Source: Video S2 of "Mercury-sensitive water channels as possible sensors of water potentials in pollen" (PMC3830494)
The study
The authors grow pollen tubes of lily (Lilium longiflorum) in culture, change the osmotic strength of the medium, add mercuric chloride (HgCl2), a thiol-binding inhibitor often used to test water channels, and combine this with a computer model of tip growth.

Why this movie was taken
It follows one living tube in hypertonic medium (0.8 M sucrose; normal growth medium has 0.3 M) containing 100 µM HgCl2, to check the condition of a mercury-treated cell while water is drawn out of it. The image is greyscale light microscopy, with no fluorescent marker mentioned. Single panel, 19 frames, about 2 s apart by the printed clock (0 to 36.6 s). No scale bar; tube radius in this study is about 8 µm.

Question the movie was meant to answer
How do the cell contents look and behave, at the tip and along the tube, in hypertonic medium with mercury?

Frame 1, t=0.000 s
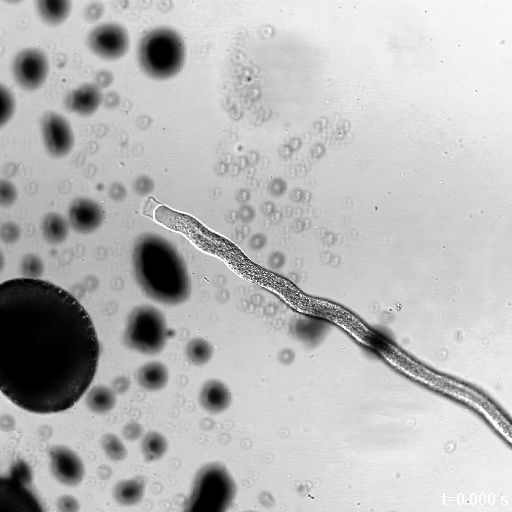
A lily pollen tube is a single cell that elongates only at its apex. Actin-based streaming normally carries organelles along the shank and turns them back just behind the tip, while small secretory vesicles fill the apical clear zone and fuse there to add pectin-rich wall and membrane. Water entering by osmosis maintains turgor, which presses the protoplast against the wall and stretches the soft apical wall. Here 0.8 M sucrose reverses the water gradient, and HgCl2 may block mercury-sensitive aquaporins, though it also binds thiols on many other proteins. The test is whether the cell stays organised and alive while it loses water.

The cell is already plasmolysed at the tip: the protoplast has pulled back, leaving an empty, angular cap of wall ahead of its smooth, rounded front. Turgor there must be essentially gone, and the water has left despite the mercury. The rounded, sharply bounded front suggests the plasma membrane still holds sucrose out. Behind it, a short, finer-textured apical region, probably vesicle-rich, gives way to a shank packed with granular organelles, so the zonation of the tip appears at least partly preserved. Along the shank the protoplast still seems to fill the tube. One frame cannot show whether the organelles are streaming; that needs the following frames.

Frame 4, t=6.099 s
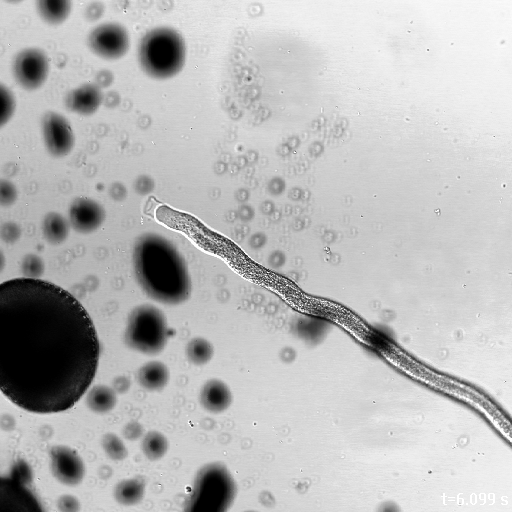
The protoplast holds its plasmolysed shape over these 6 s: its rounded front stays behind the empty wall cap, and any further retreat is about 0.1 µm, too small to call. The fast part of the water loss therefore probably preceded the movie. That need not mean osmotic balance: in lily tubes moved from 0.3 to 0.8 Osm without mercury, the tip retracted 15-20 µm and then slowed sharply with only about 10-20% of the expected water lost, apparently because water leaves mainly through a permeable tip zone (PMC3353927). The gap here is only about 10 µm, so slow loss could continue. The front has neither burst nor leaked contents into the cap, which supports an intact plasma membrane.

Inside the shank, most of the granular pattern survives from one frame to the next, with only part of it changing. Fast bulk streaming would replace the pattern within 2 s, so most organelles in focus are at best jostling or moving slowly, and slight focus change adds to the differences. The finer-textured apical region has not been invaded by a crowd of large organelles. Debris outside drifts past the tube, so the medium is flowing; that motion says nothing about cytoplasmic streaming.

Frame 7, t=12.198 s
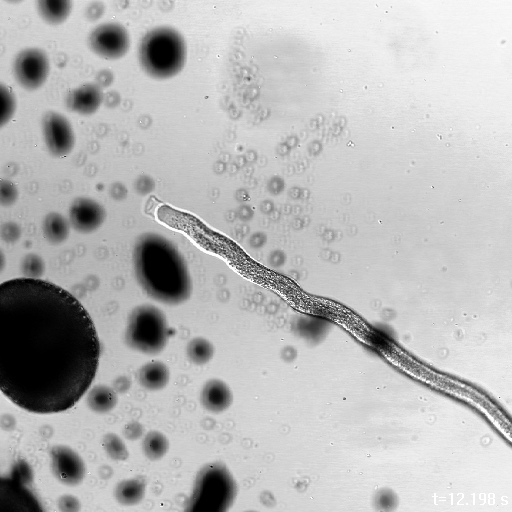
The protoplast has begun to slip slowly back: its rounded front now lies roughly 0.4 µm farther behind the wall cap than at the start, while the cap itself moves only with the settled grain beside it. The shank keeps its width, so the extra space has opened at the tip. Slow water loss through the tip is the likely cause, and a sharply bounded, unbroken front again supports an intact plasma membrane. Without an untreated tube the slowness cannot be credited to mercury.

Within the shank, faint lengthwise streaks just behind the tip have become clearer. Such lanes would fit actin bundles, which run lengthwise in healthy lily tubes, but a slow focus change has thickened the bright edge of the protoplast over the same seconds and could also bring them out. Much of the granular pattern is still carried over between frames, and a few granules near the tip stay recognisable close to the same place. Directed streaming is therefore not seen at this plane. The apical region stays finer-textured than the shank, so the cell's zonation has not collapsed.

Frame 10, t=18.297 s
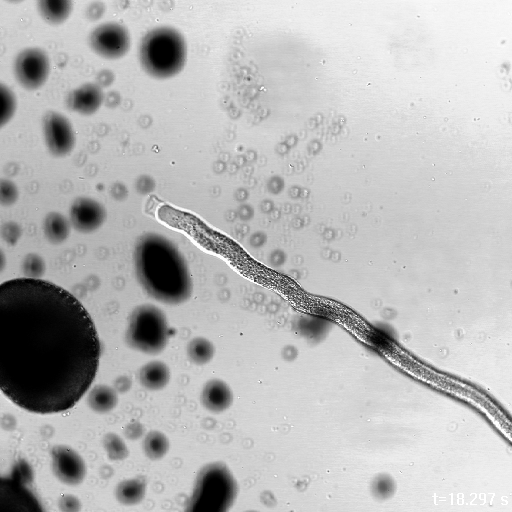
The tube is still not elongating: its empty wall cap keeps its angular shape and, along the tube, its distance from the settled grain beside it within about 0.2 µm. Growing lily tubes extend at roughly 0.2 µm per second (PMC3353927), which would give about 3-4 µm by now. Without turgor nothing stretches the apical wall; mercury may add to the arrest, but this movie cannot separate the two. The protoplast behind the cap is not refilling it; its front is about 0.5 µm farther back than at the start, little changed over these last 6 s.

The granular pattern in the shank changes only partly every 2 s, so organelles shift locally rather than stream past. A paler lengthwise strip behind the tip persists through the interval. That makes a momentary focus shift a less likely cause of the streaks, and fits a lasting lane, perhaps along actin bundles, though no traffic along it can be made out. A couple of dark granules sit about 11-14 µm behind the front and hardly move, while the crowd of granules stops farther back; the cytoplasm nearest the front remains smooth.

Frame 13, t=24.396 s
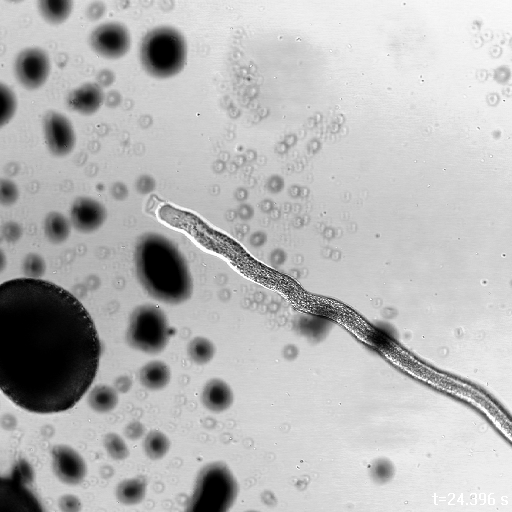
The plasmolysed cell keeps losing a little volume at the tip: the rounded front is now roughly 0.7 µm farther behind the wall cap than at the start, and nothing leaks from it. A plasma membrane seriously permeabilised by mercury would probably have let sucrose in, so that the protoplast swelled back or collapsed; slow retreat with a smooth outline instead favours an intact barrier that still lets water out.

Granular organelles in the shank have not visibly clumped, and near the tip they are becoming stiller: the dark granules behind the smooth apex occupy nearly the same places as 6 s before. In Arabidopsis pollen tubes, lipid droplets average 0.22 µm per second, but only wobble when actin or myosin is inhibited (PMC10346980). Movement here looks nearer to wobbling, so active streaming is probably stalled or very slow in this plane. Mercury acting on motor proteins or ATP supply, or crowding of the cytoplasm by water loss, could cause this; the movie does not tell them apart, and small residual motion does not prove the cell is metabolically active.

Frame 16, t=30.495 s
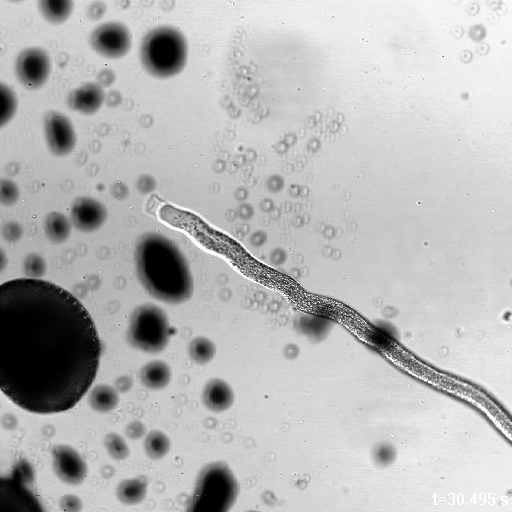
The protoplast goes on retreating slowly: its rounded front is now about 1 µm farther behind the wall cap than at the start, while the shank keeps its width and nothing leaks out. The cell is therefore near a standstill but not in a steady state, and its membrane still retains solutes. The retreat does not show whether mercury-sensitive water channels are open or blocked, because water may still cross the lipid bilayer or other channels and no untreated tube is filmed beside it.

In the oldest shank in view, the fine texture is nearly as still as the settled objects outside; in the middle shank it still changes in part from frame to frame. The granular pattern between seems to creep slowly away from the apex as a body, in the same direction as the retreating front, which suggests the cytoplasm is being drawn back as one column. I see no two-way traffic such as streaming would give. The few dark granules about 11-14 µm behind the front move back with it, and the apex ahead of the main granule crowd stays mostly smooth.

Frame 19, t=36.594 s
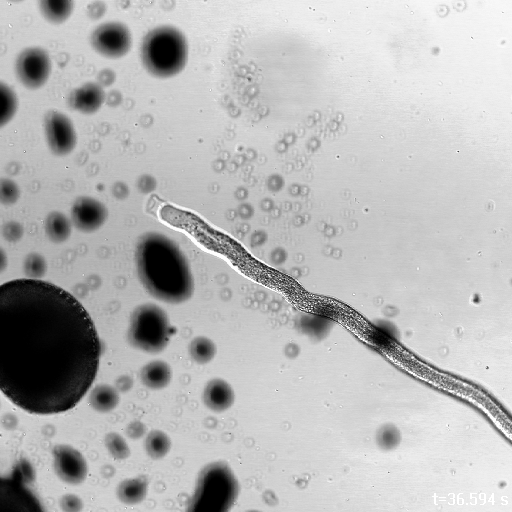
The cell ends the 36.6 s still plasmolysed and intact, with its rounded front about 1.4 µm farther behind the empty wall cap than at the start, a mean retreat of only 0.04 µm per second. The shank keeps its width and no contents escape. The granules nearest the tip are stiller than at the beginning; two dark ones behind the smooth apex have moved little more than the front itself. The smooth apex and the granule-packed shank have not mixed, but with so little movement that is weak evidence for an active barrier.

Taken together, the tube looks like a cell that has lost turgor but kept a working osmotic barrier, while its streaming is probably stalled or very slow. That argues against a ruptured or leaky membrane, not against mercury damage to transport or metabolism. Mercury evidently did not prevent plasmolysis; water crossing the bilayer or mercury-insensitive channels could suffice. Whether mercury slowed the loss would require filming its onset beside an untreated tube; recovery in normal medium would test viability.

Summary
A lily pollen tube grows only at its apex, where actin-guided transport delivers wall vesicles and turgor stretches the soft wall. Here 0.8 M sucrose has drawn water out of the cell despite the HgCl2. At 0 s the protoplast is already plasmolysed, its smooth, rounded front lying roughly 10 µm behind the outer end of an empty, angular wall cap, so turgor there is essentially gone. From 0 to 36.6 s the front slips back about 1.4 µm more, near 0.04 µm per second, while the cap stays in step with the settled grain beside it and the shank keeps its width. The protoplast neither swells back nor leaks, which fits a membrane that still holds solutes and slow continuing water loss at the tip. The tube does not elongate, as expected without turgor. Most of the granular pattern in the shank survives each 2 s step, and granules near the tip become stiller. A paler lengthwise strip behind the tip persists to the end and may be an actin lane. The start of water loss was not filmed.

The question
Partly answered. The contents look organised: a mostly smooth apical region with a few dark granules about 11-14 µm behind the front, a granule-packed shank, no visible clumping and no burst. The frames at 0, 18.3 and 36.6 s show the slow retreat of the front; those at 24.4, 30.5 and 36.6 s show granules near the tip keeping their places. No streaming is visible in the plane of focus; what remains is local jostling, slow creep away from the apex and some focus change. In a second plasmolysed tube from the same study, granules at the base of the clear zone do rearrange and advance toward the tip over about 80 s, so such movement is detectable when it occurs. Membrane rupture is unlikely here, but impaired transport is not. In plasmolysed Arabidopsis hypocotyl cells without mercury, organelles keep moving (PMC4844282), so plasmolysis alone need not stop them. Mercury did not prevent plasmolysis; whether it slowed water loss is not shown, because there is no onset and no untreated tube.

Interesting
First, visible retraction is confined to the tip. In lily tubes without mercury, the tip retracts 15-20 µm and then nearly stops far from osmotic equilibrium, which that study attributes to high water permeability at the tip and low permeability along the shank (PMC3353927). The slow retreat here fits such a late phase, though weak adhesion of the apical membrane could also contribute. Filming the onset with and without mercury, and confocal cross-sections of the shank, would discriminate.

Second, the granules look nearly immobile and seem to move back with the front. Mercury may block motors or ATP supply, or water loss may crowd the cytoplasm. Stalling in this plane is fairly certain, its cause is not. Faster imaging of labelled organelles, with sucrose alone as control, would test it. The smooth apex may persist simply because little moves: the apical actin structure normally bars large organelles (PMC7744591), but it is not tested here.

Third, the empty cap looks angular and slightly flared, with a fold-like line inside it, instead of dome-shaped. The apical wall may have buckled as the protoplast pulled back while still attached in places. The shape is clear, the mechanism a guess. Wall and membrane dyes during onset would show adhesion and any thin strands.

